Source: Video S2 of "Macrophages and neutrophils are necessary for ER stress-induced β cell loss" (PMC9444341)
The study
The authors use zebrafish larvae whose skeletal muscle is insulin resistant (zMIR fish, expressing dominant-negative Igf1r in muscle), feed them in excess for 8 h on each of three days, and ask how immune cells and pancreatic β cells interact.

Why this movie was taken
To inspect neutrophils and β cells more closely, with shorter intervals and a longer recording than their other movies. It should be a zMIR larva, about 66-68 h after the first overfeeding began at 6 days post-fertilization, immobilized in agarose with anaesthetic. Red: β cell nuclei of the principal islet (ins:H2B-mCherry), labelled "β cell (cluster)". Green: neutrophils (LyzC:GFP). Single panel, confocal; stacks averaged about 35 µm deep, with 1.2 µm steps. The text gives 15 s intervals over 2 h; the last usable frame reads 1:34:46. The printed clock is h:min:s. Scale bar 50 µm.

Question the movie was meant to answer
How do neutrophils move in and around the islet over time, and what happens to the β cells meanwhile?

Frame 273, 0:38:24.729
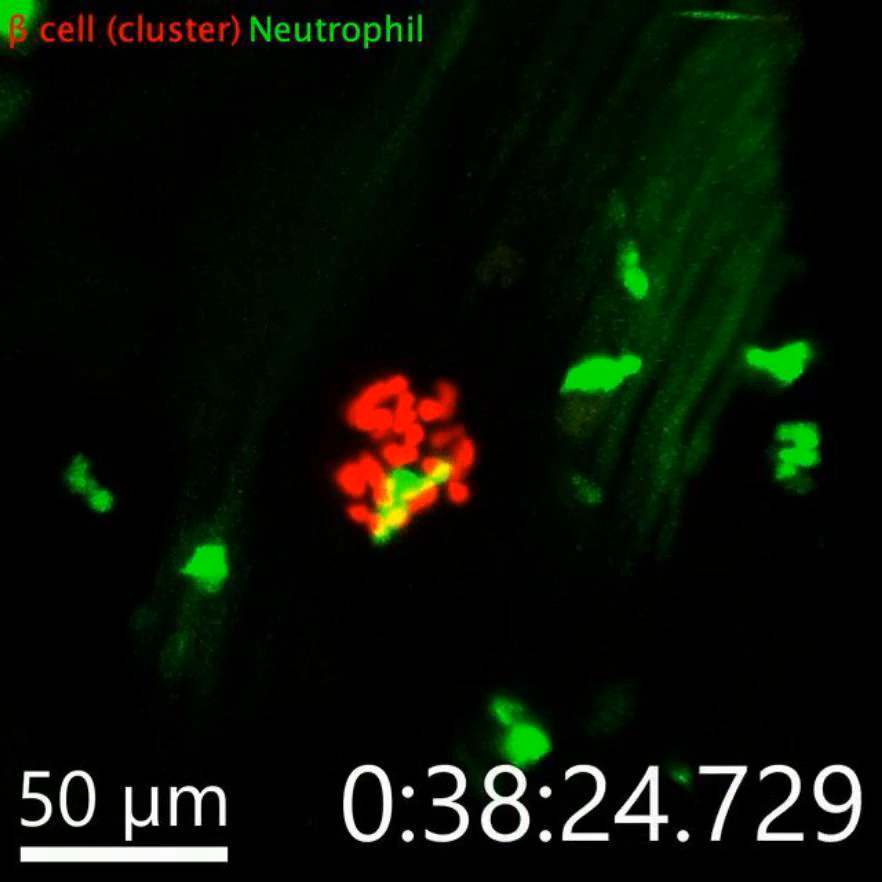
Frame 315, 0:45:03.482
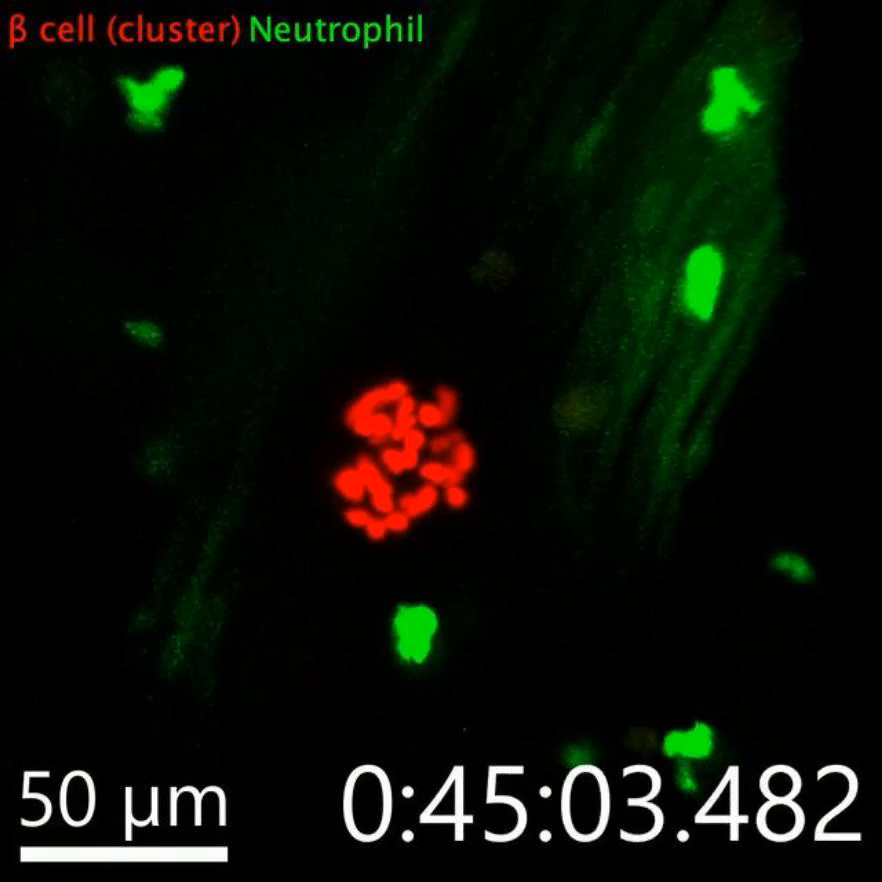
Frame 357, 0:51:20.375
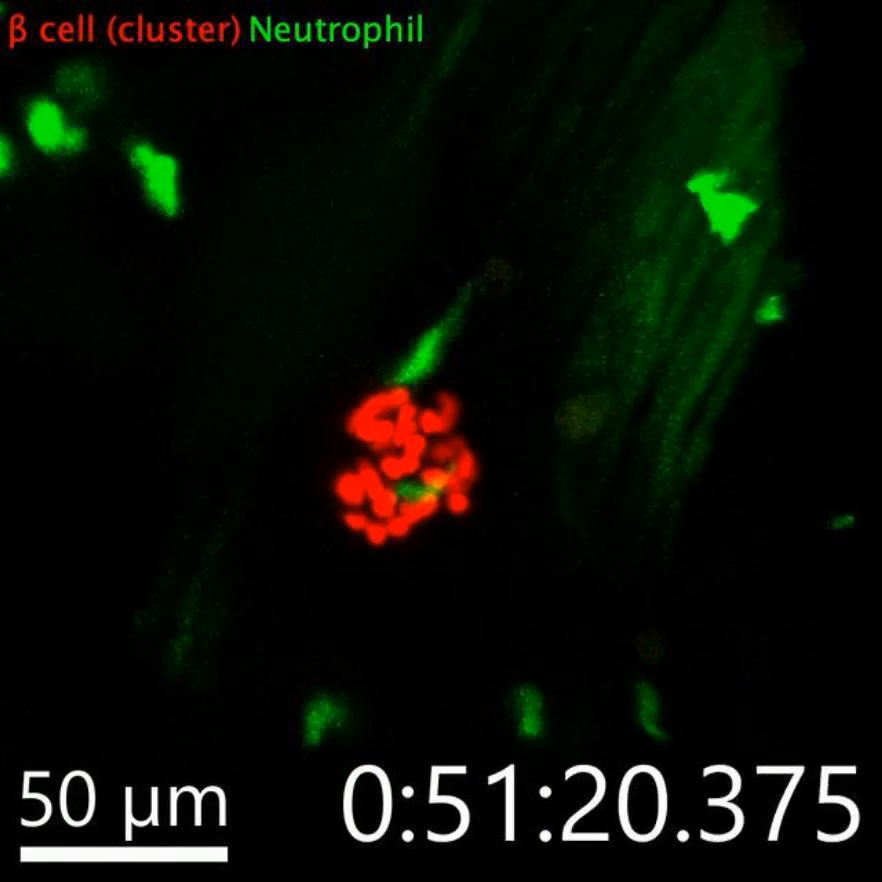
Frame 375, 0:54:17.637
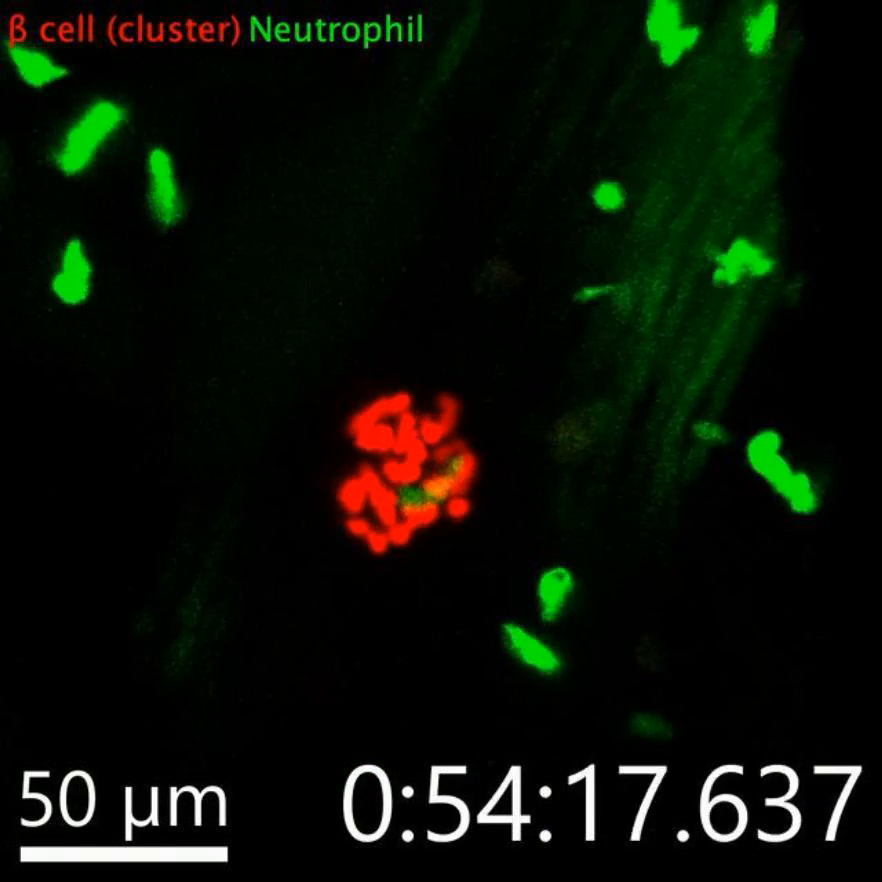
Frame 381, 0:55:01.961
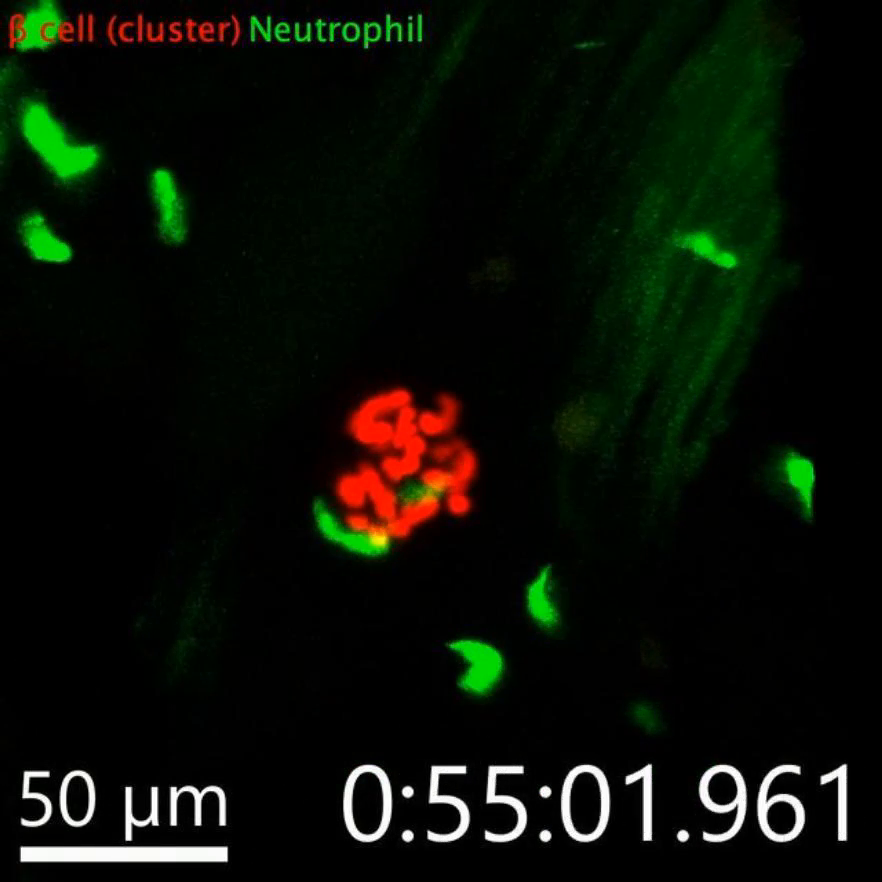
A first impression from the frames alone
Neutrophils appear to use the same islet route in opposite directions. Seen: between 0:37:40 and 0:38:24 GFP shifts from the flank into the gap and lower margin. Between 1:12:21 and 1:14:25 GFP shifts the opposite way, from gap to flank, and slides off at the shoulder. Inference: one-way capillary flow does not easily carry cells both ways along one segment. Luminal crawling against flow, flow reversal in a plexus, or crawling outside the vessel would. Established: neutrophils can crawl inside vessels across or against flow. My notes treated the route mostly as a passive conduit. Identity between time points is not certain.

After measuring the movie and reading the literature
Neutrophils go both ways along one islet route
In one live fish larva, five followed neutrophil movements along the same narrow curved track through the insulin-cell cluster went in opposite directions, three one way and two the other, but whether they crawled or were pushed by blood is untested.

What cannot be tested here comes first. This is a projected movie without endothelium, red cells or depth, so neither a vessel nor movement against flow can be shown.

What is seen: neutrophil GFP does use one curved islet route both ways. After removing repeated frames and aligning on β cell nuclei, occupancy forms a narrow track from shoulder through flank and nuclear gap to the lower margin. A kymograph shows the first reader's two events: down at 37.7-38.4 min, about 24 µm/min, and a faint cell up at 73.0-74.4 min, about 18 µm/min. An objective search found eight bright multi-step runs, four each way, against 0-3 in shuffled movies. Dropping four ambiguous ones and adding the faint cell leaves five clean movements, three up and two down. Bright cells going opposite ways overlap across the track; the faint cell sits slightly to one side, so the nominated pair alone could still be two tubes.

The cause is open. Long bodies, stepwise travel and lodging suit crawling or squeezing in a capillary plexus, about 50%. In the paper's endothelium-labelled clip S3B, neutrophils shuttle along a link joined to labelled vessel at another islet, one link in one clip. Against pure crawling, two of the five movements reach 36-39 µm/min, and many cells pass in a single frame. Flow reversal, perivascular crawling and stacked vessels remain.

The kymograph adds one episode. A faint body lay in the gap in all of 73 frames, about 26.5 min, before moving up. Mean bright GFP filled the gap in 31/126 frames before, 0/73 during and 4/64 after. Shuffling episodes gives p=0.0015, circular shifting 0.07, with the window chosen afterwards. By peak brightness the zero holds only in the right part of the gap; the left part passes threshold in 23/73 frames. Flank traffic also fell. Blocking is therefore a lead from n=1.

The source plots this experiment's tracks in Fig. 5C and reports hotspots, and S3B is titled as vessel trafficking; neither these nor Fig. S5 treats direction or lodging. The behaviour is known: in mouse skin neutrophils crawl in capillaries with and against flow and occlude them, and in culture half of long crawls go against flow. What is left as new is the islet setting and one possible lodging episode. Fast single-plane imaging with labelled endothelium and red cells would decide.

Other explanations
1. Passive pushing with flow reversal or stagnation as lodged cells alter a plexus (about 20%). For: the faster up cases; lodged bodies; the flank is a junction (frame 181), so the parting pair at 187-205 may both go downstream. Against: opposite travel on the same gap-flank stretch and movement over several frames, far slower than free capillary flow (established). Test needed: red-cell direction; cannot be run.
2. Crawling outside the vessel, in perivascular space (about 20%). For: the source could not determine exit points. Against: S3B bodies lie along labelled vessel. Test needed: endothelium in this islet; cannot be run.
3. Two overlapping vessels at different depths (about 10%). For: projection of about 35 µm; the faint body sits slightly to one side, so the nominated pair alone does not exclude two tubes. Against: bright up and down cells overlap across the track, and the right gap is free of bright GFP while the faint body is there. The cross-track test cannot see depth.
4. Identity swaps at 22 s: real for some steps (213-219, 235-237); the five clean cases have overlapping footprints frame to frame and exceed the shuffled count.
5. Drift or repeated frames: excluded.
6. The faint body is a macrophage or debris: not excluded.

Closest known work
Nearest: PMC4192594 (opened), mouse skin near S. aureus beads. Neutrophils crawl in capillaries 'moving with and against flow of blood', do not leave them, and capillaries are occluded. Same: two-way movement and lodging in small vessels. Differs: infection, mouse skin, endothelium and perfusion labelled, integrins blocked.
PMC10503216 (opened): on cultured endothelium under flow, 50% of long crawls go against flow; needs ICAM2. Differs: in vitro.
PMC9444341 (source, opened): tracks and trafficking in vessels, no direction.
PMC12077900 and PMC10378168 (abstracts only): neutrophil retention reducing lung capillary flow; islet-exocrine vessel connections.
Left as new: only the setting, an islet in a living zebrafish larva, and one possible single-cell lodging episode. Searches found no islet report, but match only titles and abstracts.

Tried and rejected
Every adjacent step as a track (31 steps, 17 up, 14 down): rejected, some join different cells. All 8 multi-step runs as clean: cut to 4 plus the faint cell. Blocking as a firm claim: rejected, circular-shift p=0.07, one episode, window picked afterwards, unequal flank traffic, and 23/73 frames over threshold in the left gap by peak brightness. 'Against flow': rejected, flow unmeasured. Parting pair at 187-205 as proof: rejected, the flank is a junction. One simple tube: rejected, a bright cell enters an inner branch at 423 while the faint body stays. Same lateral position for the two nominated events: only partly held, 0.3-1 µm apart in most frames.

